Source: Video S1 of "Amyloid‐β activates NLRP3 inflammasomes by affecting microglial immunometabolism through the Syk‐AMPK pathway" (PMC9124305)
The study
The authors culture primary microglia from the brains of newborn ICR mice, prime them with LPS, expose them to amyloid-β 42 (Aβ42), and test how the kinase Syk, the metabolic regulator AMPK, mitochondria and the NLRP3 inflammasome are involved. Bay 61-3606 is a Syk inhibitor.

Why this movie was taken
It is one of three live recordings of mitochondria, apparently one each for vehicle, LPS + Aβ42, and LPS + Bay 61-3606 + Aβ42. The file carries no treatment label; as the first video it may be the vehicle group, but this is unsure. Green is MitoTracker (500 nM, loaded for 1 h before the Aβ42 step), which stains mitochondria. Single panel, wide view of several cells. The methods give one snap every 3 min for 5 h, from 2 to 7 h after Aβ42 treatment; no clock is printed. Scale bar 10 µm.

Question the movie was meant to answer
Does the shape or arrangement of mitochondria in these microglia change over the recording, for comparison with the other treatment groups?

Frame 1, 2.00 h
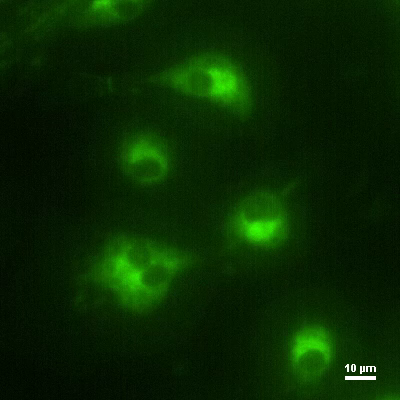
These primary microglia, the brain's resident phagocytes, carry mitochondria that supply ATP, shape calcium and redox signals, and can feed danger signals to the NLRP3 inflammasome. In other cells, mitochondria travel on microtubules, and their shape reflects a balance between Drp1-driven fission and mitofusin/OPA1-driven fusion. AMPK tunes this balance and mitochondrial turnover. The study asks whether Aβ42, acting through Syk, disturbs this system; this movie may be the vehicle baseline, but its treatment is not certain.

At the start, the cells hold most of their mitochondria close to the nucleus and to one side of it. In the compact, rounded cells, MitoTracker marks a dense cap or crescent against a dark, dye-excluding nucleus. This polarity probably reflects microtubules gathering mitochondria around the centrosome, though the thicker cytoplasm there would also add signal. A tapered cell masses mitochondria on the side of its nucleus away from its thin process, and a larger, spread cell distributes them around two dark round areas, perhaps two nuclei, overlapping cells or a vacuole.

The cells keep their dye and their outlines, so nothing suggests death. Out-of-focus light merges individual mitochondria in the caps, so their arrangement can be judged now, but not whether they are tubular or fragmented.

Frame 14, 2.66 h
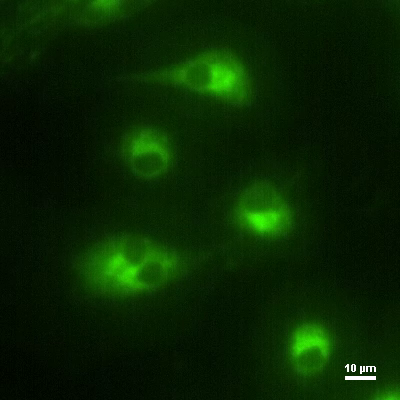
The microglia remodel their cell bodies while keeping their mitochondria clustered beside the nucleus. The large spread cell pulls in its lower lobe and ragged outer margin, mostly by 2.30 h, and becomes a smoother, elongated body. Its mitochondria follow the new cytoplasmic shape but stay densest between and beside the two dark areas. Both areas persist, making short-lived vacuoles less likely. Microglia reshape this way through actin turnover and myosin contraction, so these mitochondria are probably carried along with the cytoplasm and microtubules. The body also shifts 2-3 µm away from its compact neighbour.

The tapered cell draws material in along its thin process. A small MitoTracker-marked spot travels about 6 µm toward the cell body between 2.00 and 2.2 h and merges with the base of the process, which then carries signal several micrometres farther out until about 2.5 h before partly fading. At roughly 0.5 µm per minute, a withdrawing branch or captured fragment is more likely than motor-driven mitochondrial transport, though the signal cannot say which. The main pool remains on the opposite side of the nucleus.

The compact cells hold their caps, so polarity is stable over 40 minutes. Their small shared displacement is probably stage drift. No cell shows clear mitochondrial dispersal or dye loss, and fragmentation still cannot be judged.

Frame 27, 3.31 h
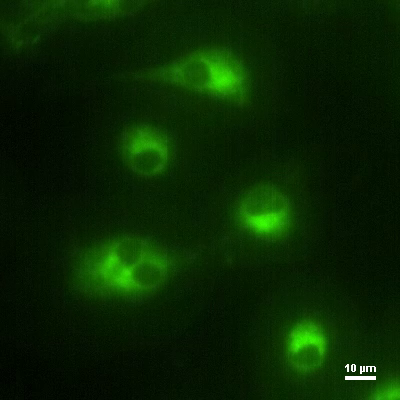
The microglia now mostly hold their organisation: mitochondria stay packed beside each nucleus, and the earlier large reshaping has slowed. The large cell draws in the cell-body margin facing its compact neighbour by a few micrometres, while a faint, thin extension persists there. Both dark areas shift away from that margin together with the dense mitochondrial mass, which fits nuclei and organelles moving with a contracting or slowly crawling cell body, although two overlapping cells remain possible. The distance between this cell and its compact neighbour has grown from about 42 µm at the start to 48 µm.

That compact neighbour keeps its mitochondria as a flat-edged cap against one side of the nucleus. The border between cap and nucleus stays straight to within about 1 µm, so the nucleus has not visibly turned or sunk into the pool, and whatever holds the mitochondria to one side remains in place.

The tapered cell's process gains no further signal, so there is no support for continued mitochondrial delivery into it. MitoTracker retention and stable polarity argue against gross mitochondrial collapse, but subtle fission or depolarisation could go unseen.

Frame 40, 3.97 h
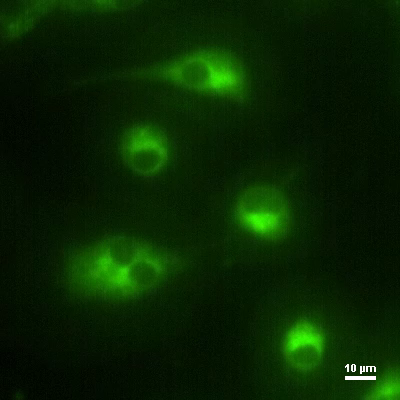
The tapered microglia is now probably sending its process outward while its cell body stays put. From about 3.6-3.8 h the MitoTracker-marked process lengthens by roughly 10-15 µm and becomes gently curved. Earlier I saw no further signal entering it, so that was a pause at most. In other cells, actin pushes such a tip forward and microtubules follow, allowing mitochondria to enter. The signal here is too faint to separate arriving mitochondria from diffuse dye, and a process settling into focus could exaggerate the growth. Meanwhile its main pool, still on the opposite side of the nucleus, tightens: the dense patch covers about 38 µm², against about 50 µm² in the first hour.

The compact cell with the dense, flat-edged cap shows a faint, thin extension on its nuclear side more clearly from about 3.7 h. It was already present at 2.00 h and dimmed in between, so this is an existing process brightening or returning to focus rather than new growth. Its mitochondria remain opposite. The large cell spreads slightly at its far end, and its dense mass blends more with its surroundings, through mild spreading or defocus.

Mitochondria otherwise stay beside every nucleus, so peripheral remodelling proceeds without dispersing the main pool.

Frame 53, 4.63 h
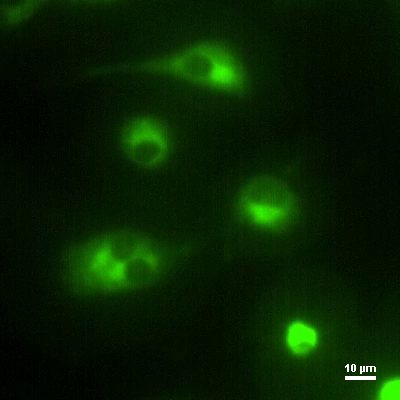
One compact microglia, and then its neighbour at the field edge, shrink and condense while the other cells hold steady. The first contracts from about 4.05 to 4.5 h, losing at least a fifth of its outlined area and leaving a bright core about 12 × 11 µm. Its dark nuclear area shrinks to a notch, and the mitochondrial crescent becomes a saturated, sharply edged mass. The edge cell, mostly outside the field, brightens abruptly at about 4.3 h, some 10-15 min after the first began, and looks rounder by 4.42 h.

This probably begins cell death: in apoptosis, ion and water loss plus actomyosin contraction shrink the cell and nucleus. Retraction and rounding could look similar by stacking mitochondria in depth. The first cell's summed signal hardly changes as it contracts, so packing explains the brightness more simply than a rise in membrane potential, although saturation limits this. Absence of swelling gives no support to pyroptosis, and phototoxicity remains possible.

The earlier absence of signs of death therefore no longer holds for every cell. The other compact or tapered cells keep their polarity. The tapered cell's process stops lengthening after about 4.2 h, while its mitochondrial patch gathers further into a compact, bright mass of about 35 µm². The large cell extends its faint process slightly toward its neighbour.

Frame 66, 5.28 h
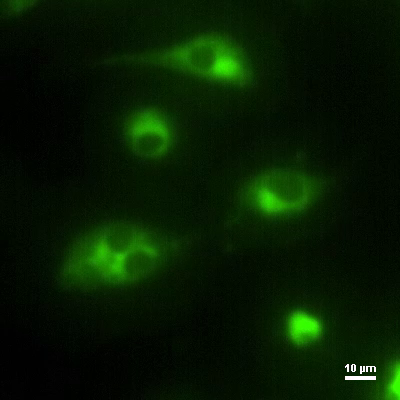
The compact microglia with the flat-edged mitochondrial cap now polarises and moves away from the large cell, while the condensed cell fails to recover. Between about 4.8 and 5.3 h the polarising cell changes from nearly round, about 18-20 µm across, to a spindle about 25 µm long, and its distance from the large cell grows from 52 to 57 µm. Its cap becomes a lopsided crescent, thickest at one nuclear flank with a thin arm around the nucleus. Actin-driven spreading probably stretches the body, while microtubules and a shifting nucleus reposition the mitochondria. From about 4.9 h a thin tail with a small marked tip points back toward the large cell; the tip stays put as the body moves off, as a trailing, adherent process would. A very faint strand may continue from it to the large cell, so contact is possible but not established.

The condensed cell stays about 11 µm across, which makes transient rounding less likely and favours a lasting, death-like state. Its MitoTracker signal drops by about a fifth between 4.9 and 5.1 h, and its edge softens. The other cells keep their signal and edges, so whole-field bleaching or defocus does not explain this; falling membrane potential, dye leakage or local lifting of the cell could. No blebs or swelling are resolved.

The tapered cell's process retracts about 5 µm by 5.2 h. It and the remaining compact cell keep their mitochondrial polarity.

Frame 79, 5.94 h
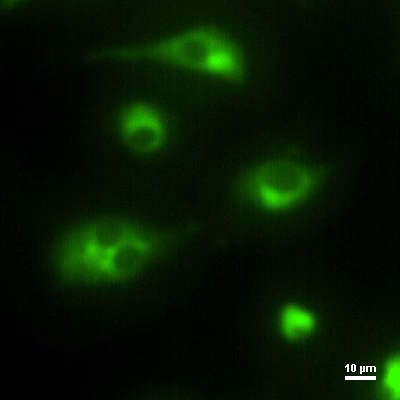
The large cell now draws in a thin strand that reached most of the way to the spindle-shaped neighbour. At about 5.4 h the strand runs from the large cell to a small marked tip at the place where the neighbour's tail had ended. The tip then travels steadily toward the large cell, from about 39 to 29 µm from its centre by 5.94 h, while the neighbour moves off. Either the large cell is withdrawing its own long process, or it is reeling in a piece of the neighbour's tail that was left behind; MitoTracker cannot say whose material this is. Microglia can link through actin-based tunnelling nanotubes and exchange mitochondria (PMC8527836), but transfer is not shown here.

The spindle cell keeps its shape and rearranges its mitochondria. The dense pool, heaped at one nuclear flank at 5.28 h, now lies more evenly beneath the nucleus as a smoother crescent. Rotation of the nucleus, or repositioning of the centrosome and its microtubules, could produce this; fusion or fission need not be involved.

The condensed cell stays about 11 × 10 µm and neither respreads nor breaks apart, but its signal is now nearly 30% below its level just after contraction. That supports lasting injury or death without identifying the pathway.

The tapered cell holds its mitochondria in a compact, bright ball of about 32 µm² beside the nucleus. The remaining compact cell keeps its crescent.

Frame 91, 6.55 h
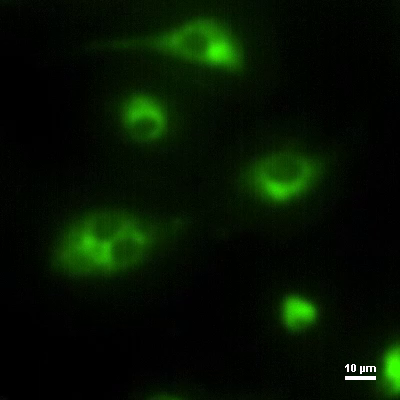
The surviving microglia are now mostly in a holding phase, making small edge adjustments around a stable perinuclear mitochondrial pool. The large cell keeps drawing in the tip of its faint process, by about 4 µm more, leaving a shorter, slightly blunter end; this continues the withdrawal seen at 5.94 h at a slower pace. Actin disassembly and myosin tension probably drive it. Its mitochondria stay densest between and beside the two dark areas. The gap between this cell and the spindle cell widens only slightly, to about 61 µm, so their movement apart is nearly over.

The spindle-shaped cell evens out its mitochondrial crescent further, with the thickest part now nearly centred beneath the nucleus, which continues the earlier rearrangement. The tapered cell's process shortens by about 3 µm and then regains that length, a small cycle of retraction and extension, while its compact main pool stays opposite.

The condensed cell remains about 11 × 10 µm across, keeping its dimmer nuclear notch. More than two hours without respreading or fragmenting fits lasting injury. Its MitoTracker signal keeps falling, now more than a third below its level just after contraction, whereas the survivors' signal does not, so its mitochondria are probably still losing potential or dye. No further cell condenses, so the damage is not visibly spreading.

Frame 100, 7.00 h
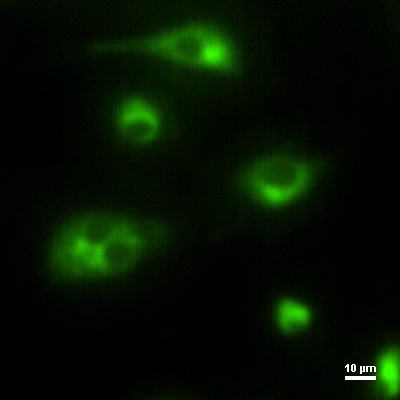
The surviving microglia end the recording still adjusting their edges around a stable perinuclear mitochondrial pool. After about 6.75 h, the large cell replaces its thin process with a shorter, broader, faint lobe. This continues the earlier withdrawal and probably reflects a filament-like tip giving way to a small actin-driven sheet, though defocus could broaden it too. Its dense mitochondria stay between and beside the two dark areas, so little of the main pool follows.

The tapered cell's process shortens by perhaps 3 µm relative to the body, which suggests mild retraction, and its mitochondria remain gathered in a compact ball. The spindle-shaped and compact cells keep their crescents. The condensed cell shrinks slightly, to about 10 µm, and ends with little more than half the signal it had after contracting, without recovery or fragmentation.

Over five hours, the large and spindle cells moved about 20 µm farther apart, and mitochondrial placement around nuclei changed: the spindle cell's cap became a crescent, and the tapered cell's broad patch shrank from about 54 to 31 µm². The survivors showed no lasting dispersal. Fission, fusion and membrane potential remain unresolved, and two condensing cells cannot identify the treatment.

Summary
Microglia keep mitochondria near the nucleus, probably through microtubules converging on the centrosome, an array that reactive microglia favour (PMC13137944), while actin and myosin reshape the cell edge. MitoTracker shows this pool as caps or crescents at 2.00 h. The large cell pulled in its ragged margin by about 2.30 h, and its mitochondria stayed densest between and beside two dark areas. The tapered cell's process lengthened by roughly 10-15 µm around 3.6-4.2 h, then cycled by a few micrometres, while its main pool stayed opposite and tightened into a ball. One compact cell condensed between about 4.05 and 4.5 h, and the edge cell brightened at about 4.3 h. The first never respread and slowly lost signal, which suggests lasting injury or death by an unidentified route. Another compact cell became a spindle between about 4.8 and 5.3 h; its mitochondria heaped at one nuclear flank, then evened into a crescent. It and the large cell moved about 20 µm farther apart, and from 5.4 h the large cell drew in a thin strand that had reached most of the way between them. Surviving cells thus remodelled their edges and moved around a persistent perinuclear pool.

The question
The movie answers partly. Mitochondrial arrangement changes within some cells, but surviving cells retain perinuclear clustering, with no lasting dispersal. The 4.63 and 5.94 h frames show the spindle cell's flat-edged cap becoming a crescent. The 2.00 and 7.00 h frames show the tapered cell's broad patch, about 54 µm², gathering into a bright ball of about 31 µm² on the same side of the nucleus; a neighbouring compact cell's pool stays near 45 µm². The clearest disruption is the condensed cell, whose crescent at 3.31 h becomes a dense mass by 4.63 h, through whole-cell shrinkage. The shape of individual mitochondria is unresolved, so fission and fusion cannot be judged. In a companion recording, one marked cell fills with several dark, dye-excluding spaces, which no cell here does, but without treatment labels this cannot show an effect of Aβ42 or Syk.

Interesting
1. Two neighbouring cells condensed within about 15 minutes of each other, while the others survived. A released danger signal, shared local stress or chance could explain this. I am confident of the timing but have low confidence in coupling. Many fields imaged with annexin V, caspase and membrane-permeability reporters, plus low-light controls, would test it.

2. The condensed cell kept its compact form for over 2.5 h, with no visible fragmentation or clearance by neighbours, yet its MitoTracker signal fell by more than 40% while the survivors' did not. A stalled death with slow loss of potential or dye could explain this. The fall is clear; its cause is not. TMRM, phosphatidylserine labelling and fluorescent phagocytosis markers would help.

3. As the spindle and large cells separated, a marked tip stayed where the spindle cell's tail had been and then slid about 15 µm into the large cell. It could be the large cell's own process or a piece of its neighbour's tail. I am confident of the direction, not of the owner. Two-colour cells with genetically tagged mitochondria would test transfer, because MitoTracker itself can pass between cells without mitochondria (shown for astrocytes and neurons, PMC13030966).

